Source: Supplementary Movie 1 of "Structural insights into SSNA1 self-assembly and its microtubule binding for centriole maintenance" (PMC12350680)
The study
The authors determine the structure of C. elegans SSNA-1 fibrils by cryo-EM, test how mutations change self-assembly and microtubule binding in vitro, and use CRISPR-edited worms to ask what the protein does in the embryo.

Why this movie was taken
It is the wild-type (ssna-1 WT) control, to be compared with a matching movie of embryos in which the ssna-1 gene is deleted. A live C. elegans embryo is filmed by spinning disk confocal microscopy (60x objective). GFP::histone (green) marks chromosomes, mCherry::β-tubulin (red) marks microtubules, and GFP::SPD-2 (also green) marks centrosomes, so two markers share the green channel. Single panel. The related figure covers the 2-cell to 8-cell stages. The printed clock runs from 00:00 to 64:00, probably min:s, over 65 frames, so about 1 min per frame. There is no scale bar in the frames shown.

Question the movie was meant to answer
How do chromosomes, spindle microtubules and centrosomes behave during the early cell divisions of an embryo with normal ssna-1?

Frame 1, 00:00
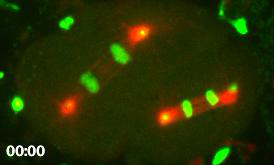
This is a two-cell C. elegans embryo in which both blastomeres are already separating their chromosomes on bipolar spindles. The obliquely dividing cell is probably anterior AB, and its neighbour, dividing close to the long axis, is probably germline precursor P1. In early worm embryos, each cell inherits one centrosome with a pair of centrioles, which separate and duplicate. SPD-2 helps to recruit pericentriolar material, which nucleates microtubules, so two centrosomes normally make two spindle poles. The control movie asks whether that count holds through rapid, successive divisions with normal SSNA-1, the baseline for judging embryos without it.

Both cells are in anaphase: each has two compact histone-labelled chromatin masses with a tubulin-rich pole beyond each and fainter microtubules bridging the gap. AB's chromatin sets lie about one and a half times as far apart as P1's, fitting the known lead of AB over P1, although spindle size and tilt also affect the distance. SPD-2 foci sit within the tubulin at both AB poles and P1's inner pole. At P1's outer pole, a green-channel spot of similar size lies beside the tubulin; it is probably a centrosome that moved between the two channel exposures, though histone shares that channel. The bright chromatin bodies outside the embryo probably include polar bodies at the anterior and nuclei of maternal tissue; a companion study of the same markers filmed embryos dissected from the mother (PMC12141670), so they need not mean filming in the uterus.

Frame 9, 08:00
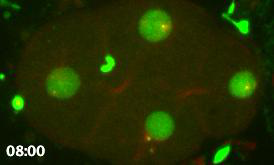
The embryo has completed both divisions and re-entered interphase as a four-cell embryo, probably ABa at the anterior, ABp and EMS flanking the middle, and P2 at the posterior. AB's nuclei rounded up by 01:00 and P1's by about 04:00, confirming AB's lead. Histone signal spread and dimmed as chromatin decondensed and nuclei swelled. Midzone microtubules gathered into bundles, brightest in AB around 03:00-04:00, and now persist as fading midbody remnants.

Centrosomes shed most of their tubulin, probably as mitotic kinase activity fell and pericentriolar material disassembled. SPD-2 resolved into paired foci in ABp by 02:00, P2 by 05:00 and EMS by 06:00, suggesting separating centriole pairs; duplication itself cannot be seen. Foci now lie beside or over the nuclei, except EMS's second focus, which is farther out.

A compact chromatin body from outside the anterior surface moved in beside AB's division plane between 00:00 and 02:00 and stayed there, so it is probably a polar body carried in with the cleavage furrow; in other work, blastomeres clear polar bodies by phagocytosis (PMC11581207). P1's outer pole contained SPD-2 by 01:00, as expected for a centrosome.

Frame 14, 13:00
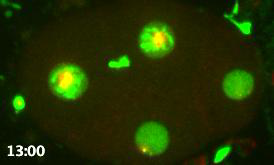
The two AB daughters have entered mitotic prophase while EMS and P2 remain in interphase, so the AB lineage's lead carries into the next cycle. ABa and ABp chromatin turned from smooth to granular around 09:00-10:00 and then coarsened into bright clumps as chromosomes condensed. It still fills round nuclei, suggesting that the envelopes have not yet fully broken down. In early worm embryos, AB's enrichment in PLK-1 and CDC-25 helps drive this earlier mitotic entry.

Their centrosomes gained tubulin over the same minutes, fitting maturation, in which SPD-2, SPD-5 and PLK-1 expand the pericentriolar material. ABa shows two tubulin-rich centres at 09:00-10:00 and 12:00 but a merged mass at 13:00; ABp shows mostly one. Poles stacked along the viewing axis probably explain this, as AB daughters normally divide left-right, so one mass need not mean one centrosome.

EMS and P2 nuclei kept swelling, with small centrosomes and smooth chromatin. EMS's outlying focus moved in to the nuclear edge by about 12:00. Both midbody remnants lost their microtubules, AB's first.

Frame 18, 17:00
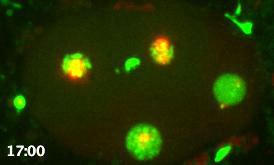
ABa and ABp have passed from prophase into mitosis proper, and their spindles are gathering the chromosomes. At 14:00 condensed, rod-like chromosomes still sat inside round nuclei. By 15:00 the surrounding nucleoplasmic haze had largely gone and the cytoplasm looked slightly brighter, fitting envelope breakdown and release of soluble GFP::histone. The freed chromosomes then drew into compact clusters by 16:00, probably as spindle microtubules captured kinetochores and aligned them.

ABa's two tubulin-rich poles were distinct at 14:00-15:00, then overlapped; ABp's show as two at 15:00 and again at 17:00. This supports two poles per cell on tilted spindles. ABa's chromosomes now surround central tubulin, as expected for a spindle seen nearly end-on, so a metaphase plate is likely but cannot be confirmed. Neither cell shows separated chromatids.

EMS follows: its centrosomal tubulin grew, and its chromatin became granular by 17:00, marking prophase. P2 remains smooth, with two small centrosomes now well apart, extending the staggered AB, EMS, P2 order.

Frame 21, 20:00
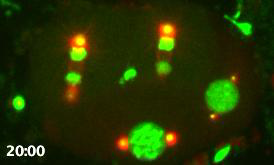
ABa and ABp have entered anaphase, each dividing its chromosomes into two compact sets with no visible lagging chromatin. Their spindles were still foreshortened at 18:00, lengthened in view by 19:00, and had separated the chromatids by 20:00, probably after APC/C-activated separase cut cohesin. This supports the earlier end-on reading: the spindles tilted into view as they elongated. AB-daughter spindles are known to skew during division. ABa shows two SPD-2-containing poles; ABp's second is very faint, probably out of focus. Weak midzone microtubules span each gap.

EMS's mature centrosomes overlapped over the nucleus at 17:00, appeared as a pair at 18:00, and flanked it along the anterior-posterior axis by 19:00. This fits rotation of the nucleus-centrosome complex, which in other work depends on Wnt and MES-1/SRC-1 signals from P2 and cortical dynein. EMS chromatin condensed into thick threads, marking late prophase. P2's centrosomes now sit on opposite sides of its nucleus, with modest tubulin gain and slightly granular chromatin, probably early prophase.

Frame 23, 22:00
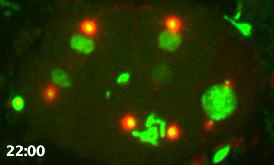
EMS has entered prometaphase, its chromosomes freed into the cytoplasm between two mature spindle poles. At 21:00 thick chromosomes still lay within a round nuclear haze; by 22:00 the haze had gone and separate rods had clustered unevenly, indicating envelope breakdown. Microtubules have probably begun capturing kinetochores, but no metaphase plate has formed. EMS's outlying SPD-2 spot at 21:00 again overlapped tubulin by 22:00, so the pole probably moved between channel exposures; it is not evidence for a third centrosome.

ABa and ABp have progressed from anaphase to telophase. Their chromatin sets moved farther apart, broadened and dimmed as chromosomes began decondensing, while midzone tubulin faded. ABp's faintest set is probably also leaving focus. ABa's division axis tilted as its lower set moved anteriorly, fitting the expected spindle skew. Its centrosomes remain tubulin-rich, so disassembly lags chromosome separation.

P2's coarser, granular chromatin strengthens the prophase reading and keeps it behind EMS.

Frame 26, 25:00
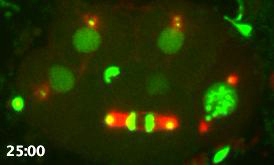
EMS has aligned and separated its chromosomes on a clearly bipolar spindle, moving from prometaphase to anaphase in about three minutes. One chromosome arm still lagged toward the anterior pole at 23:00, but a tight plate stood midway between the poles by 24:00. By 25:00 two parallel chromatin bars had parted with no visible bridge, probably after the spindle checkpoint was satisfied and cohesin was cleaved. The poles drew closer during congression, then moved apart sharply at anaphase, suggesting cortical pulling, midzone sliding or both. Each pole carries a single SPD-2 mass, and the spindle keeps its anterior-posterior alignment.

The AB granddaughters have re-formed round, swelling nuclei with smooth chromatin, while their centrosomes shed tubulin. SPD-2 resolves into two foci in ABp's in-focus daughter by 25:00, probably separated centrioles.

P2's chromosomes have condensed into clumps and its centrosomes have grown, marking late prophase. The spot beside its inner centrosome could be a chromosome or SPD-2 displaced between channel exposures.

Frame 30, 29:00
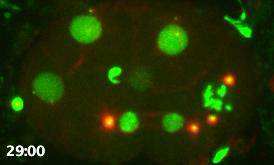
EMS has left mitosis and is rebuilding two nuclei, MS anteriorly and E posteriorly, while P2 has begun prometaphase. EMS's chromatin bars moved apart mainly by 27:00, broadened at 28:00 and became round nuclei by 29:00, fitting decondensation and envelope re-formation as CDK1 activity falls. Thin midzone microtubules still span the gap, and a shallow ventral notch between the nuclei suggests furrowing. Each centrosome has shrunk to a compact tubulin mass; MS's looks larger, though focus could explain this.

P2's chromosomes condensed into thick rods inside nuclear haze through 28:00. By 29:00 the haze was gone, indicating envelope breakdown, and the chromosomes lay unaligned between two SPD-2-containing poles. P2's inner SPD-2 overlapped tubulin from 26:00, so the stray spot at 25:00 was probably displaced SPD-2.

The AB granddaughters' nuclei swelled and their centrosomes lost nearly all tubulin. In the three in focus, two SPD-2 foci separated around the nucleus, supporting the normal two-centrosome count before the next division.

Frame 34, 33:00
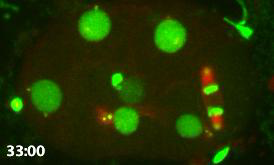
P2, the last four-cell-stage blastomere to divide, has aligned its chromosomes and entered anaphase. At 30:00 they were bunching between the poles, with one arm still reaching toward the dorsal pole; a tight plate formed by 32:00, and two compact sets had separated by 33:00 without a visible bridge. As in EMS, the poles approached during congression and moved apart at anaphase. The spindle also swung toward the dorsal-ventral axis in view, so the dorsal set will probably go to C and the ventral one to germline P3. Both poles carry a single SPD-2 mass, now dimmer.

MS and E nuclei swelled with smooth chromatin as their centrosomes disassembled. SPD-2 resolved into two foci in each by 32:00-33:00, suggesting separated centrioles. E lost most of its tubulin while MS kept a broader halo, making a real size difference more likely than focus alone. The AB granddaughters remain in interphase, with small centrosomes.

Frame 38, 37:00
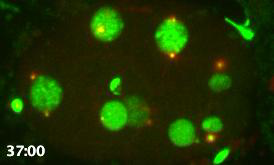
The embryo has completed the nuclear divisions that give eight nuclei, and the AB lineage is already entering the next mitosis. P2's chromatin sets moved apart until about 35:00, then broadened, dimmed and rounded into probable C and P3 nuclei by 37:00. Midzone tubulin faded, and the pole tubulin shrank to compact asters, each around one SPD-2 focus. P3's chromatin is still uneven, so decondensation is probably incomplete.

The AB granddaughters' chromatin turned granular at 36:00-37:00 within round nuclei as their centrosomes regained tubulin and SPD-2, marking early prophase and renewed maturation. The faint nucleus near the polar body, probably the fourth granddaughter, shows similar changes. From re-formed round nuclei to granular chromatin took about 13 minutes, against 8-9 in the previous AB cycle, fitting known cycle lengthening; AB was already in late anaphase when filming began, so round nuclei are the fairer starting point.

MS and E stay smooth. MS's centrosomal tubulin fell to about a sixth between 32:00 and 34:00 and its remaining halo vanished by 36:00, so its earlier excess was delayed disassembly rather than a lasting difference. Each now shows one clear focus; its partner is probably out of focus.

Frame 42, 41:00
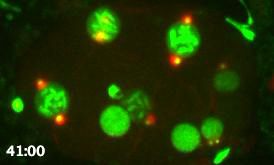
The four AB granddaughters have advanced together to late prophase, packing their chromatin into discrete chromosomes before releasing them to spindles. Granular chromatin coarsened through 38:00-39:00 into thick threads and short rods by 41:00. Residual histone haze still fills round nuclei, so the envelopes probably remain largely intact. The faint fourth nucleus now contains threads too, strengthening its identification as an AB granddaughter.

Their centrosomes gained tubulin and SPD-2, consistent with continuing maturation. Two of the in-focus cells have one mature centrosome on each side of the nucleus, ready to form a bipolar spindle; the third's centrosomes overlap its nucleus. In the posterior cell, SPD-2 shifts from one side of its tubulin to the other, probably through movement between exposures.

MS and E remain smooth and in interphase. P3's chromatin smoothed by 38:00-39:00, while C and P3 nuclei swelled and their asters shrank. P3's single SPD-2 mass resolved into two foci that moved apart at 40:00-41:00, suggesting centriole separation. A faint third spot nearby lies at E's nuclear edge, where two foci were resolved at 39:00, so it is more likely E's than an extra P3 centriole.

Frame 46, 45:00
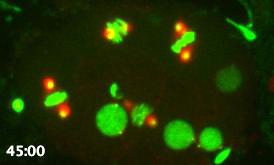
The four AB granddaughters have broken down their nuclear envelopes within about a minute of each other and are aligning their chromosomes on bipolar spindles. The posterior cell lost its nuclear haze by 43:00, as probably did the fourth cell; both come from ABp. The anterior and dorsal cells, from ABa, followed by 44:00, so sister cells kept time with each other. By 45:00 the anterior cell's thick rods form a tight plate, only about two minutes after they lay inside a hazy nucleus, probably through rapid kinetochore capture and congression. The posterior cell's plate is still irregular, and the dorsal cell's chromosomes form a cluster, perhaps seen obliquely. None has reached anaphase. The fourth cell's second pole, faint at 44:00, is clear by 45:00 as its chromosomes move into focus, so all four spindles show two poles.

MS, E, C and P3 remain in interphase with swelling nuclei, and C's remaining centrosomal signal fades. MS regains a second visible SPD-2 focus, supporting the focus explanation. P3's two SPD-2 foci now sit on separate sides of its nucleus.

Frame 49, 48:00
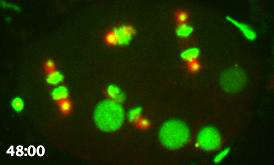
At least three of the four AB granddaughters have entered anaphase, with ABp's daughters slightly ahead of ABa's, the same order as their envelope breakdown. The posterior cell's plate was straight by 46:00, split into two parallel bars by 47:00, and by 48:00 the sets were far apart across faint midzone microtubules. The fourth cell, its sister, also appears to be in anaphase: one chromatin set lies by its outer pole and another, with nearby tubulin, now overlaps the polar body, about as far apart as the posterior cell's sets. The anterior cell did not keep its early plate. It thickened and became uneven at 46:00, thinned into a plate again by 47:00 and split by 48:00, its sets still close. Late chromosome movement or a tilting plate could explain this. The posterior and anterior cells each split within about a minute of their last straight plate and four minutes after envelope loss, probably once alignment was complete and APC/C was active. No bridge or lagging chromatin is visible, and the poles moved sharply apart. The dorsal cell's spindle is foreshortened, so its stage is unclear.

The posterior cell's upper SPD-2 lay beside its tubulin at 47:00 but realigned, favouring movement between exposures over a detached centrosome.

MS, E, C and P3 remain in interphase. C shows a faint SPD-2 focus at its nuclear edge, so its centrosome persists.

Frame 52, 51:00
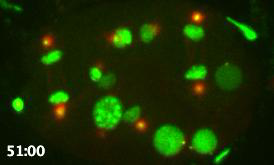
All four AB granddaughters have now separated their chromosomes and are moving from late anaphase into telophase. The dorsal cell's chromatin split into two distinct sets by 49:00, settling its unclear stage. The anterior cell's sets moved apart mainly by 50:00, then slowed, while the posterior cell's broadened across thin midzone microtubules. No lagging chromatin or bridge is visible. In the fourth cell, the inner chromatin set has drawn clear of the compact polar body. Both its sets look dimmer and rounder, from decondensation or focus.

Each in-focus pole remains single. SPD-2 brightness fluctuated from pole to pole: the anterior cell's dorsal focus dimmed at 48:00-50:00 but brightened again by 51:00, while the ventral foci of the anterior and posterior cells are dimmer now, the posterior cell's together with its tubulin. In other work, SPD-2 leaves the pericentriolar material before gamma-tubulin and the SPD-5 scaffold (PMC7147112). Changes this brief and uneven fit focus as well as disassembly, so this movie does not establish that order here.

MS has entered prophase: its chromatin turned coarsely granular by 50:00-51:00, and centrosomal tubulin reappeared ventrally. That is about 25 minutes after EMS anaphase, against 16-17 in the AB granddaughters. E, C and P3 remain largely smooth, with small SPD-2 foci, so MS leads its sister E.

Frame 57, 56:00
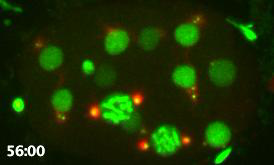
The AB lineage has re-formed eight interphase nuclei, while MS and E prepare to divide. The chromatin of the eight AB great-granddaughters became round and smooth by about 53:00-54:00, although the fourth pair stays faint, probably out of focus. Thin tubulin remnants persist between the anterior and posterior pairs. Their centrosomes lost pericentriolar tubulin, and single SPD-2 masses resolved into two sharp foci, first in the posterior pair's ventral daughter at 54:00, then in others. The foci moved apart, supporting centriole separation about seven minutes after anaphase; duplication itself remains unseen.

MS chromatin condensed into thick threads, marking late prophase. Its two centrosomes matured on opposite sides and swung roughly 30 degrees toward the anterior-posterior axis between 53:00 and 55:00, probably through dynein pulling. E follows by about two minutes: its chromatin became granular at 52:00-53:00 and tubulin-rich centrosomes flanked it by 54:00-55:00. Both cells therefore have two centrosomes ready for bipolar spindles. C and P3 remain smooth.

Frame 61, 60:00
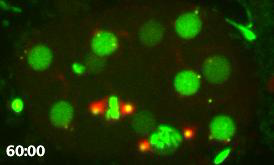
MS has broken down its nuclear envelope and aligned its chromosomes, while its sister E remains in late prophase. MS still held thick chromosomes in a thinning nuclear haze at 57:00. The haze was gone by 58:00, rods lay unevenly between the poles at 59:00, and a tight plate stood across the spindle by 60:00, probably through kinetochore capture and congression. The poles drew closer and finished rotating onto the anterior-posterior axis. Each remains single; the anterior pole's offset SPD-2 probably reflects movement between exposures.

E's chromosomes thickened and crowded toward one side, but residual haze suggests a largely intact envelope, keeping it at least two minutes behind MS. Its two centrosomes kept maturing.

The AB great-granddaughters' nuclei swelled as their centrosomes lost nearly all tubulin. SPD-2 pairs moved farther apart; in the posterior pair's ventral cell, one focus stayed at the nucleus while the other moved out until it lay more than a nuclear radius from the nuclear edge, as one of EMS's did earlier. C and P3 remain in interphase; P3 shows two separated foci.

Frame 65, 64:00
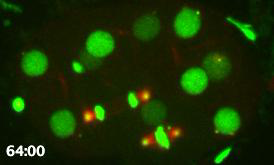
MS has segregated its chromosomes, and E has followed it from late prophase to metaphase. MS's chromatin kinked at 61:00 and re-formed a straight plate by 62:00, so the plate at 60:00 was not yet stable, as in the anterior AB granddaughter earlier. Its sets parted by 63:00 without a visible bridge, about five minutes after envelope loss, against four in the AB granddaughters. Its poles then moved rapidly apart as the spindle tilted, fitting cortical pulling and midzone elongation.

E lost its nuclear haze by 62:00. A chromosome arm reached toward the anterior pole, then joined a tight plate by 64:00 as the poles drew closer. A small green-channel spot near its posterior pole is unexplained; SPD-2 or chromatin is possible, but no matching aster is visible.

The outlying SPD-2 focus of the ventral cell in the posterior AB pair kept a small tubulin signal and moved back toward its nucleus from 62:00, covering about half the gap by 63:00. It is no longer separate at 64:00, so it has probably rejoined the nucleus or left focus. C's centrosomal SPD-2 regains faint tubulin, perhaps beginning maturation. P3 and the AB great-granddaughters remain in interphase. Where both poles could be seen, this control kept bipolar spindles with no convincing extra pole.

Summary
Early *C. elegans* blastomeres alternate chromosome condensation and decondensation with centrosome growth and disassembly. Mature SPD-2-containing centrosomes organise two-pole spindles. After mitosis they lose tubulin, and SPD-2 often resolves into two foci, probably separated centrioles that seed the next two poles.

AB and P1 were in anaphase at 00:00, AB two to three minutes into it, and four interphase nuclei were present by 08:00. Divisions then became staggered by lineage: anaphase was visible in ABa and ABp at 20:00, EMS at 25:00 and P2 at 33:00. Known lineage differences in mitotic regulators probably drive part of this order. The AB granddaughters lost their envelopes at 43:00-44:00, ABp's daughters first, and separated chromosomes by about 47:00-49:00. MS followed at 63:00, while E was in metaphase at 64:00 and C and P3 remained in interphase.

Successive AB-lineage anaphases were about 22 minutes, then 27-29 minutes apart. P1 to EMS took about 25 minutes and EMS to MS about 38, so cycles lengthened in both lineages. The EMS centrosomes also moved onto the anterior-posterior axis before division, probably by dynein pulling.

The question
With normal SSNA-1, chromosomes condense, align and separate into two sets without a convincing bridge. Spindles show two poles wherever both are in view, and centrosomes mature, disassemble and resolve into paired foci. Frames at 00:00, 20:00, 25:00, 33:00, 48:00 and 63:00-64:00 show the divisions; 29:00-33:00 and 54:00-56:00 show the foci.

The movie answers the control question clearly for in-focus cells, but partly for the whole embryo. Extra poles would be visible in focus with this imaging: the matching deletion movie shows a plainly three-armed P2 spindle. Out-of-focus poles, shared green labels and movement between exposures limit exact centrosome counts, and the spot near E's posterior pole at 64:00 is unexplained. This one wild-type embryo cannot by itself show what SSNA-1 does.

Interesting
1. MS's centrosome kept about 2.5 times the tubulin of E's at 32:00, and both had lost nearly all of it by 34:00-36:00, a lag of one to two minutes. Sister centrosomes may disassemble pericentriolar material at different rates, perhaps through polarity or centriole age; in the one-cell embryo, polarity cues give anterior and posterior centrosomes distinct disassembly patterns (PMC13643532). Confidence is moderate. Volumetric SPD-5 and tubulin imaging across many embryos, with photoconverted centrioles to mark age, would test this.

2. Metaphase plates may form, loosen and re-form before anaphase. The anterior AB granddaughter's plate was tight at 45:00, uneven at 46:00 and straight at 47:00, splitting by 48:00; MS's did the same at 60:00-63:00. Plate tilt is an alternative. Both cells split a minute after the later plate, so stable alignment or time since envelope loss could set anaphase onset. Confidence is low to moderate, with one-minute sampling and two cells. Faster volumetric imaging with and without the checkpoint protein MDF-1 would test it.

3. One SPD-2 focus left the nucleus and came back in two cells: EMS (out at 07:00, back by about 12:00) and a posterior AB great-granddaughter (out by 58:00, returning at 62:00-63:00). Centrosome-nucleus attachment may loosen transiently in normal interphase, which matters because centrosome detachment is reported in about 15% of ssna-1 deletion embryos (PMC12141670). Confidence is moderate. Tracking centrioles with a nuclear-envelope marker after partial ZYG-12 or dynein depletion would test this.

